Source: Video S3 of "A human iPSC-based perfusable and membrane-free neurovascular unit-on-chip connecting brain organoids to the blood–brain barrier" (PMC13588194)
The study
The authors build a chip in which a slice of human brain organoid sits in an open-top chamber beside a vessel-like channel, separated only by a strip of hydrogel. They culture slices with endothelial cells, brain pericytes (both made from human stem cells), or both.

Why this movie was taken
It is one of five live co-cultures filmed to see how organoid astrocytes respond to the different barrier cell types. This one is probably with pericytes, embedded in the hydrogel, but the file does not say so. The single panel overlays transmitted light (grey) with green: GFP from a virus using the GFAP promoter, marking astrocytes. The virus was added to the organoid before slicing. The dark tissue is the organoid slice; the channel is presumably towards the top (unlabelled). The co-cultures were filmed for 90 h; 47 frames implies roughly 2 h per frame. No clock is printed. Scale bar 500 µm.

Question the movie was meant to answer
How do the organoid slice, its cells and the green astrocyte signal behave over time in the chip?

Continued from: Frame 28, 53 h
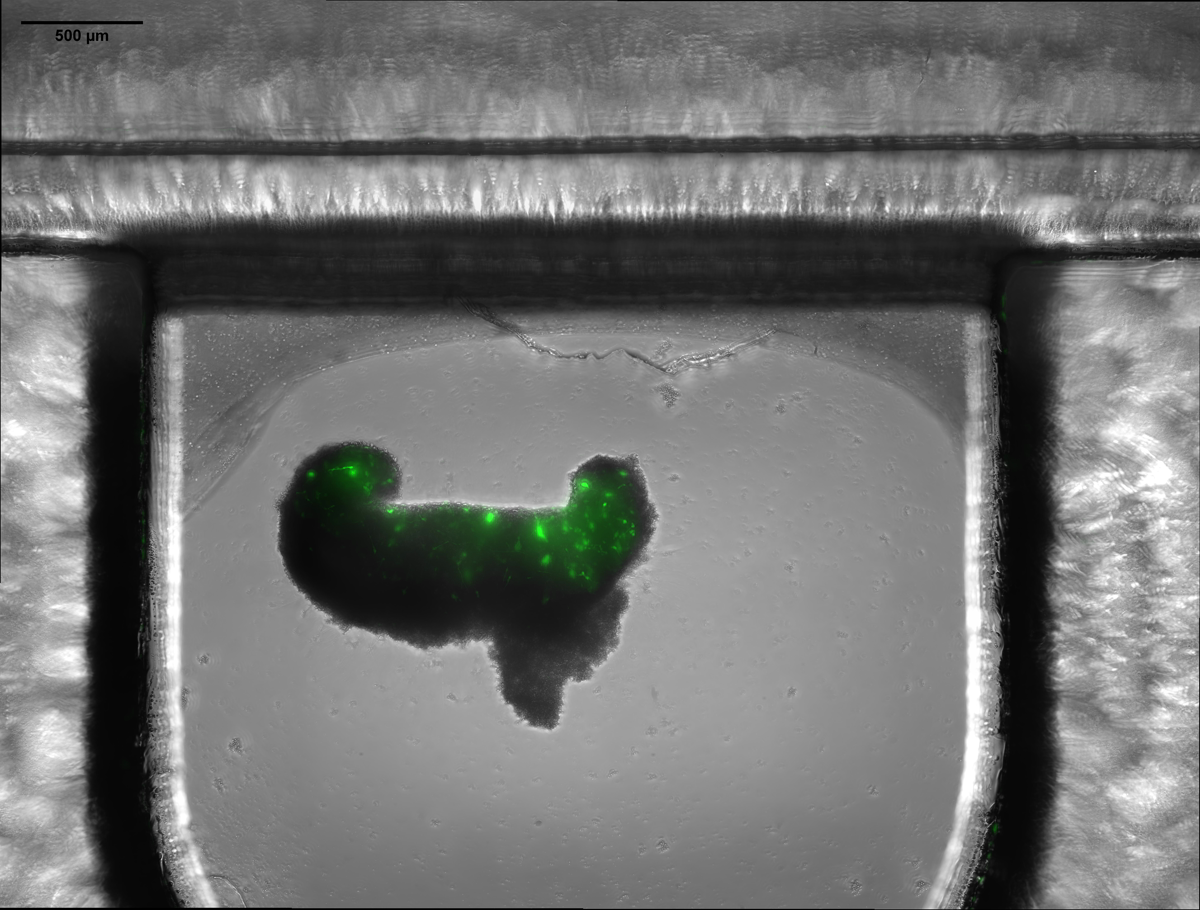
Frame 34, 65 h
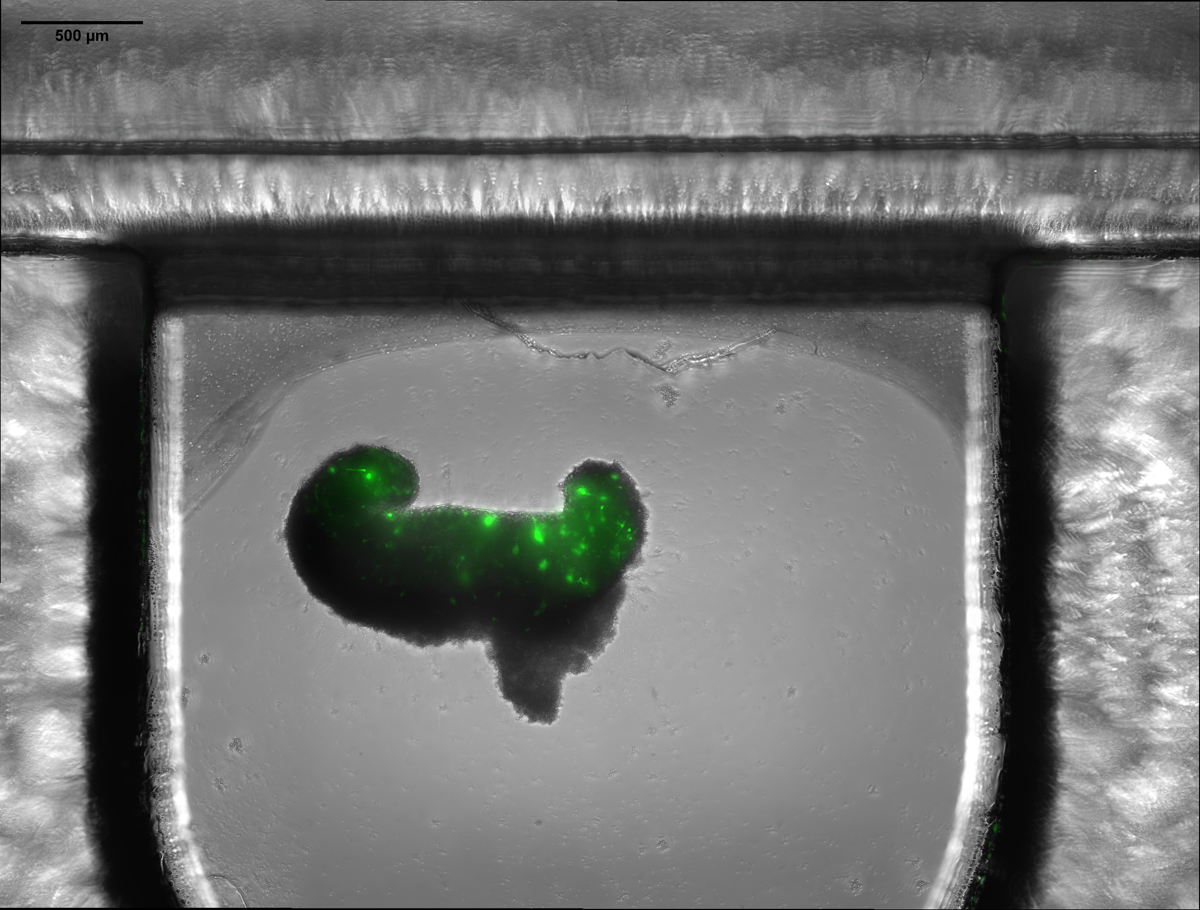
The slice is still folding and tightening while unlabelled outgrowth spreads across the floor around it. Its overall shortening is slowing: it loses about 60 µm of length over 12 h, compared with roughly 110 µm in the previous interval. The far corner keeps curling inward at a steady pace, carrying its two GFP-positive astrocytes 65-90 µm. With a smaller inward movement of the lobe, this narrows the mouth of the fold by about 110 µm. The middle margin stays nearly fixed and the lower projection retracts about 20 µm, which fits continued contraction and compaction, probably driven by actomyosin tension and adhesion. Curling out of the plane remains possible.

The fan below the lobe lengthens to about 350 µm, with thicker cell-like bodies near the tissue and thin strands ahead of them. Strands also leave the underside of the slice, and a few fine ones appear on the gel-facing side of the lobe. Extension over bare floor fits neurites and migrating cells.

GFP rises gradually as a diffuse glow in both curled ends while the plastic walls stay unchanged. Resident astrocytes are probably still accumulating reporter, but folding also stacks more marked cells in the light path, so this does not establish astrocyte activation. The thin process beside the bright corner cell moves with the tissue and does not lengthen, which weakens the case for active growth. No process visibly reaches the gel.

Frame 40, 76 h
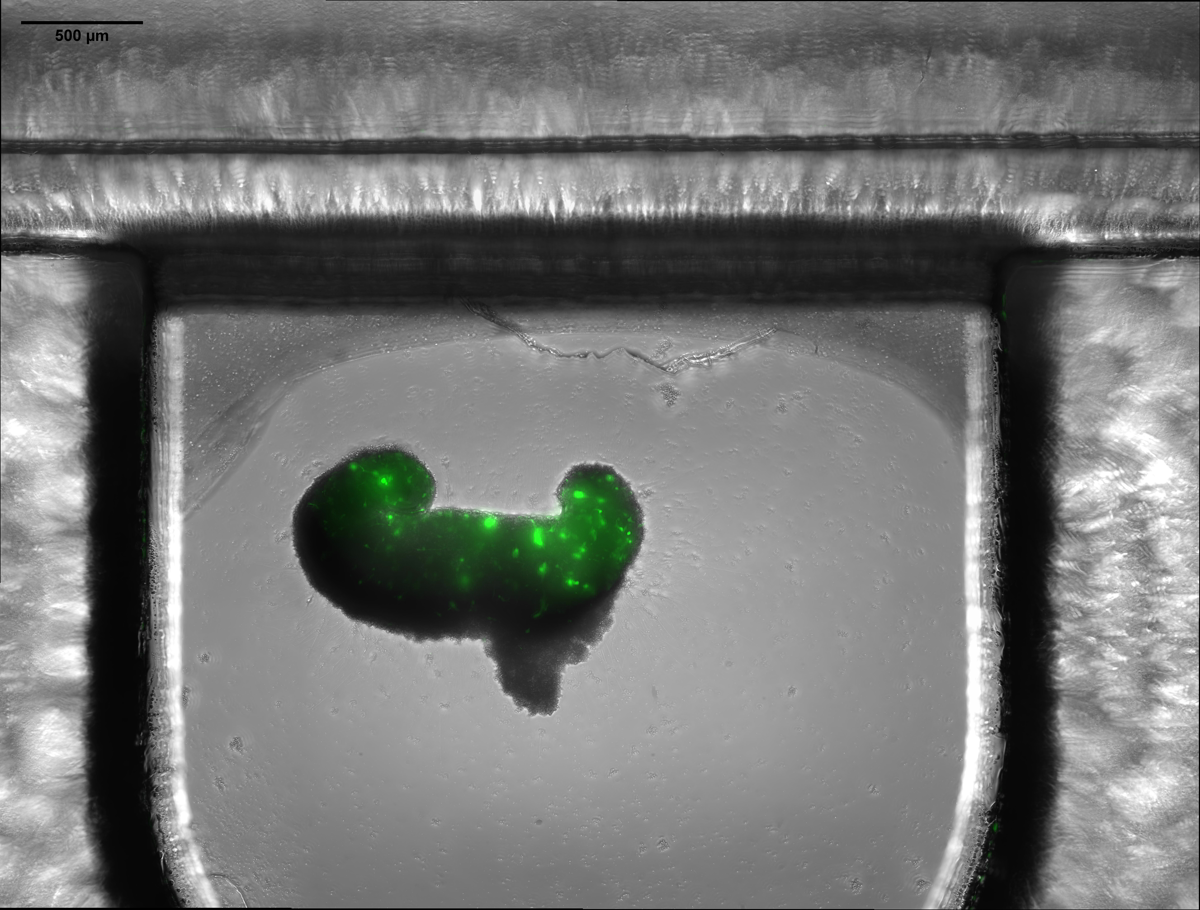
The slice keeps folding and compacting while a dense fringe of unlabelled cells and thin processes spreads from its edges. Beside the GFP-rich lobe, cell-like bodies crowd the first 200 µm or so and single strands reach about 450 µm. They lie on floor the tissue never covered, so this is outgrowth, probably neurites and migrating neural cells, rather than fibres left behind. Fine strands also rise from the gel-facing side of the lobe, up to about 200 µm, but end well short of the gel.

Most of the fringe has no visible GFP. From about 72-76 h, though, one small marked point moves outward at the lobe's outer edge and begins to protrude from it. It could be an astrocyte leaving or the tip of a marked process.

The far corner carries its bright astrocyte another 65-70 µm inward, narrowing the fold's mouth by about 80 µm, while the middle margin holds nearly still. The lower projection retracts about 30 µm, consistent with contraction. GFP glow rises in both ends, probably from reporter build-up plus tissue overlap. The thin process beside the corner cell becomes less distinct, probably as the tissue rolls out of focus, further weakening the case for its growth.

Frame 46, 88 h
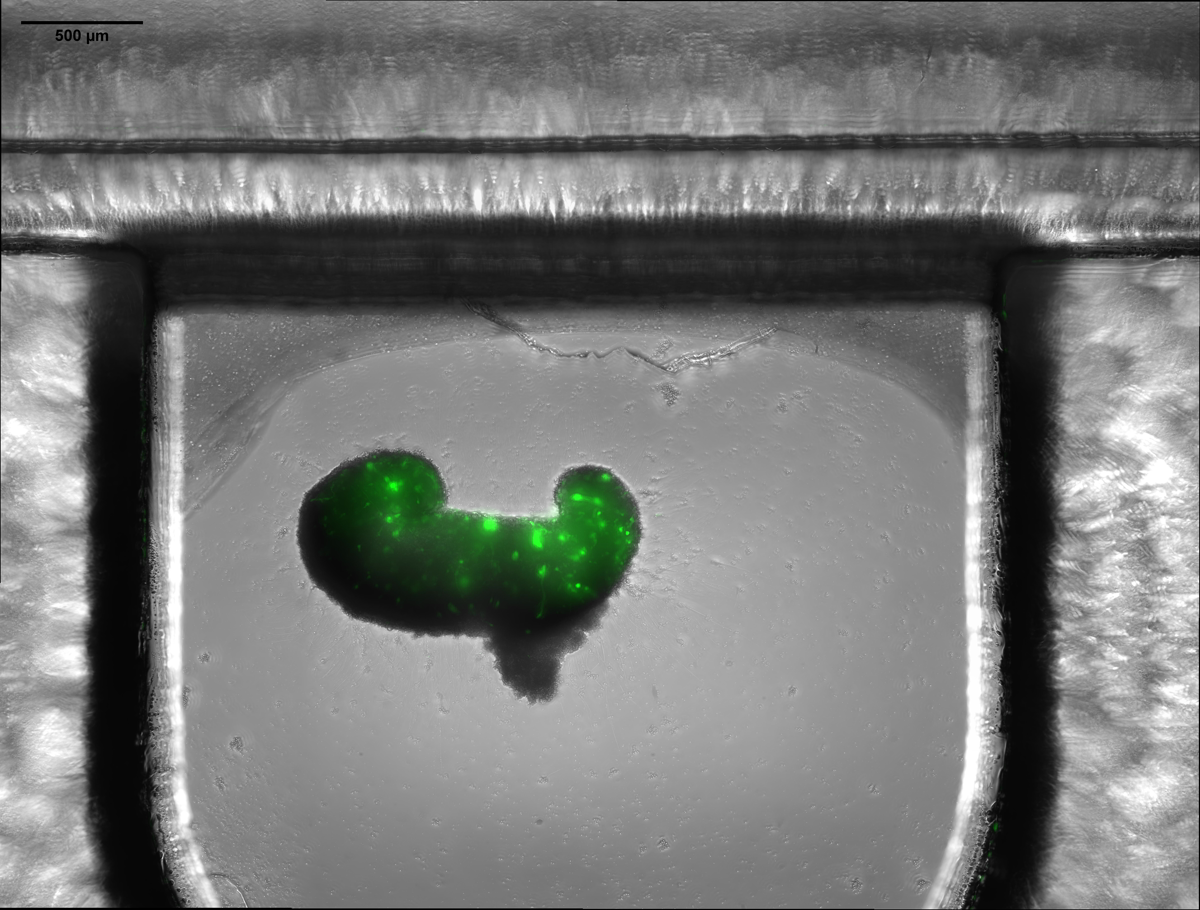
A GFP-marked cell or process tip leaves the lobe, and unlabelled cells migrate out around it. The marked point that was protruding at 76 h separates from the outer edge by about 78-80 h and moves steadily away, at roughly 6-7 µm/h, to about 80 µm outside the tissue. It travels sideways and partly toward the gel, among the unlabelled outgrowth. No marked trailing link is visible, so a small migrating astrocyte fits, but a process with a dim shaft would look similar.

The unlabelled fringe thickens and advances. One elongated cell moves well over 100 µm in about 6 h and stops about 400 µm from the slice, which shows real migration. Fine strands also surround the far corner and underside, and those on the gel-facing side reach roughly halfway to the gel. None visibly arrives.

Folding is slowing: the far corner carries its bright astrocyte about 45 µm inward and slightly back from the gel, compared with about 65-70 µm before, and the fold's mouth narrows by about 70 µm. The lower projection retracts faster, by about 50 µm, and becomes blunter, which fits contraction drawing in loosely held tissue.

Resident astrocytes keep their arrangement while GFP glow rises. Deep below the lobe, a marked process becomes continuous with a cell body about 180 µm away. Its far tip does not advance, so GFP filling or focus explains this better than growth. Contact with barrier cells remains unsupported.

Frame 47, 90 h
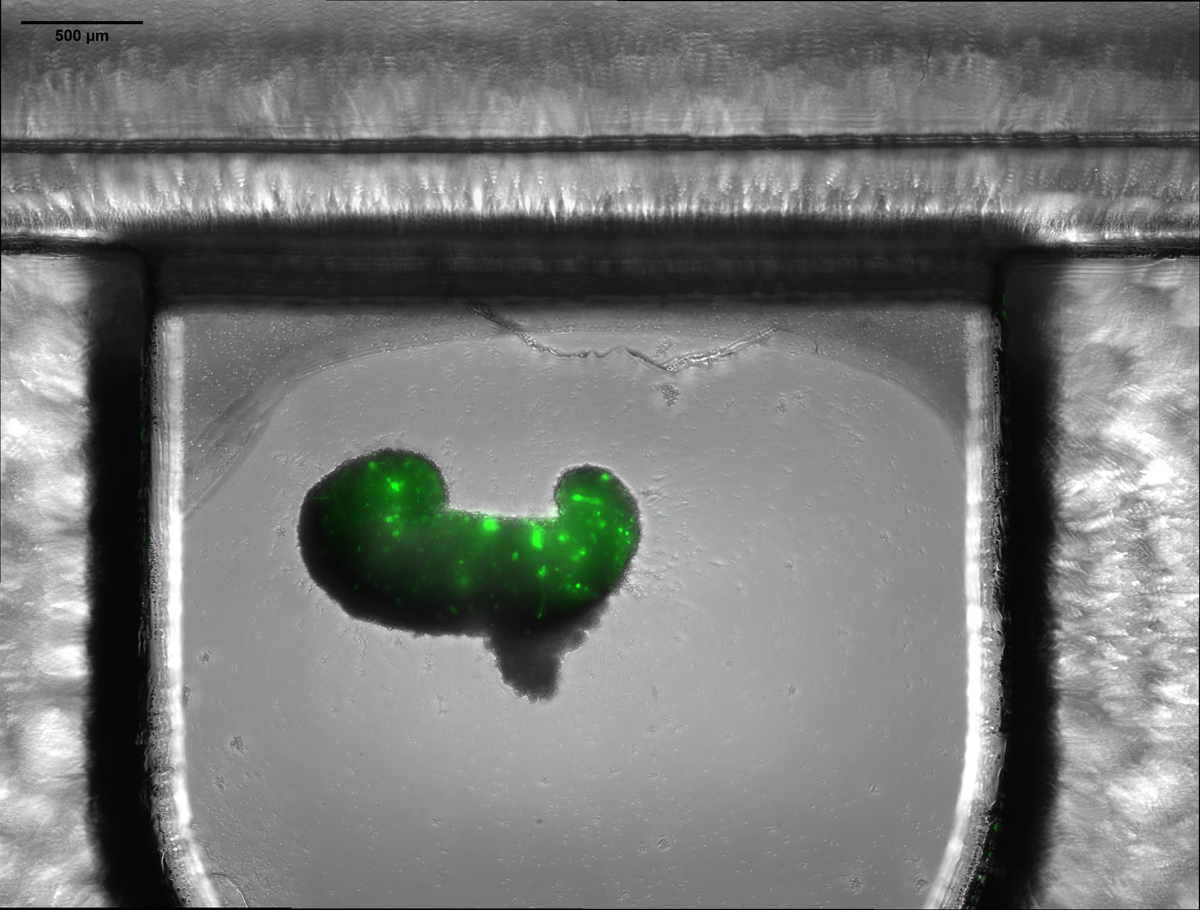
The slice itself barely changes over these last two hours, so the movie ends during slow compaction, with no late burst of folding. The far corner carries its bright astrocyte by 5 µm or so and the lower projection shortens by 5-10 µm, both near the measurement limit. That fits gradual contraction against increasingly packed tissue.

The marked point outside the lobe continues outward by about 10 µm, to roughly 90 µm from the tissue, so its departure is still under way. The unlabelled outgrowth around the slice changes little in this short step. Resident astrocytes keep the same arrangement and nearly the same brightness, and the thin marked process deep below the lobe does not lengthen.

Over 90 h, the movie supports tissue folding, rising reporter signal in resident cells, extensive unlabelled outgrowth and the exit of one marked cell or process tip. It shows no astrocyte contact with the gel, and without a control culture it cannot attribute any of these changes to barrier cells.

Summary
This chip places a human brain organoid slice near a hydrogel strip and vessel-like channel, so that organoid astrocytes and barrier cells could exchange secreted signals or make contact. GFP marks cells that took up the virus and have an active GFAP promoter.

At 0 h the slice is about 1.7 mm long, with a faint GFP cluster in one lobe. By 25 h, marked astrocytes line much of the smooth, gel-facing margin and the far corner bulges forward. A disturbance at 27 h, probably a medium change, clears loose tissue and is followed by a brief opening of the slice at 29 h. Both ends then curl inward, fastest between 41 and 53 h, while the middle margin only drifts slightly away from the gel. The fold's mouth narrows from roughly 850 µm at 41 h to 455 µm at 90 h, and the slice shortens to about 1.4 mm. Actomyosin tension and cell adhesion probably drive this. GFP rises throughout in cells that largely keep their arrangement. Unlabelled outgrowth starts at the outer flank at about 41-49 h and later surrounds much of the slice, reaching 400-450 µm. From about 76 h one marked cell or process tip leaves the lobe.

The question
The movie answers this partly. It clearly shows the slice folding and compacting (0, 41, 65 and 90 h), GFP rising in resident cells (0, 25 and 90 h) and unlabelled processes and cells extending onto the floor (53, 65 and 90 h). Most astrocytes are carried by the bending tissue rather than migrating. The exception is one small marked point that moves about 90 µm out of the lobe between 76 and 90 h. No marked process reaches the gel, and the unlabelled strands on that side visibly cover only about half the gap.

The movie does not show whether barrier cells cause any of this. GFP also rises in all four companion co-cultures, with a step at the same handling time. Reporter build-up, tissue overlap and handling can all raise the signal, opaque tissue hides deeper cells, and there is no culture known to lack barrier cells. The presumed pericytes are also unlabelled, so their behaviour cannot be followed.

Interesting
1. The slice folds toward its smooth, GFP-rich margin. That margin may be the organoid's original surface, with a more contractile layer than the cut faces. I am confident of the folding but not of its cause. Blebbistatin, laser cuts along the margin, or slices turned around relative to the gel would test contraction against attraction.

2. GFP begins in one lobe and along the smooth margin, while the lower projection stays almost unmarked. Viral access, regional differences in astrocyte content, or poor health of the projection could explain this. The pattern is clear but the cause is open. A second virus with a ubiquitous promoter, GFAP and SOX9 staining, and a death dye would separate these.

3. The slice sends out abundant unlabelled outgrowth but almost no marked cells. Strands cross floor the tissue never covered and one elongated cell migrates over 100 µm in about 6 h, so I am confident that this is outgrowth. Neurites with migrating neurons or progenitors are likely, but cell identity is a guess. In two companion co-cultures several marked cells or processes lie outside the tissue, so the poor exit here could reflect the barrier cells present, the slice's distance from the gel, or variation between slices. Replicate slices at matched distances, with staining for neuronal, progenitor and glial markers, would separate these.

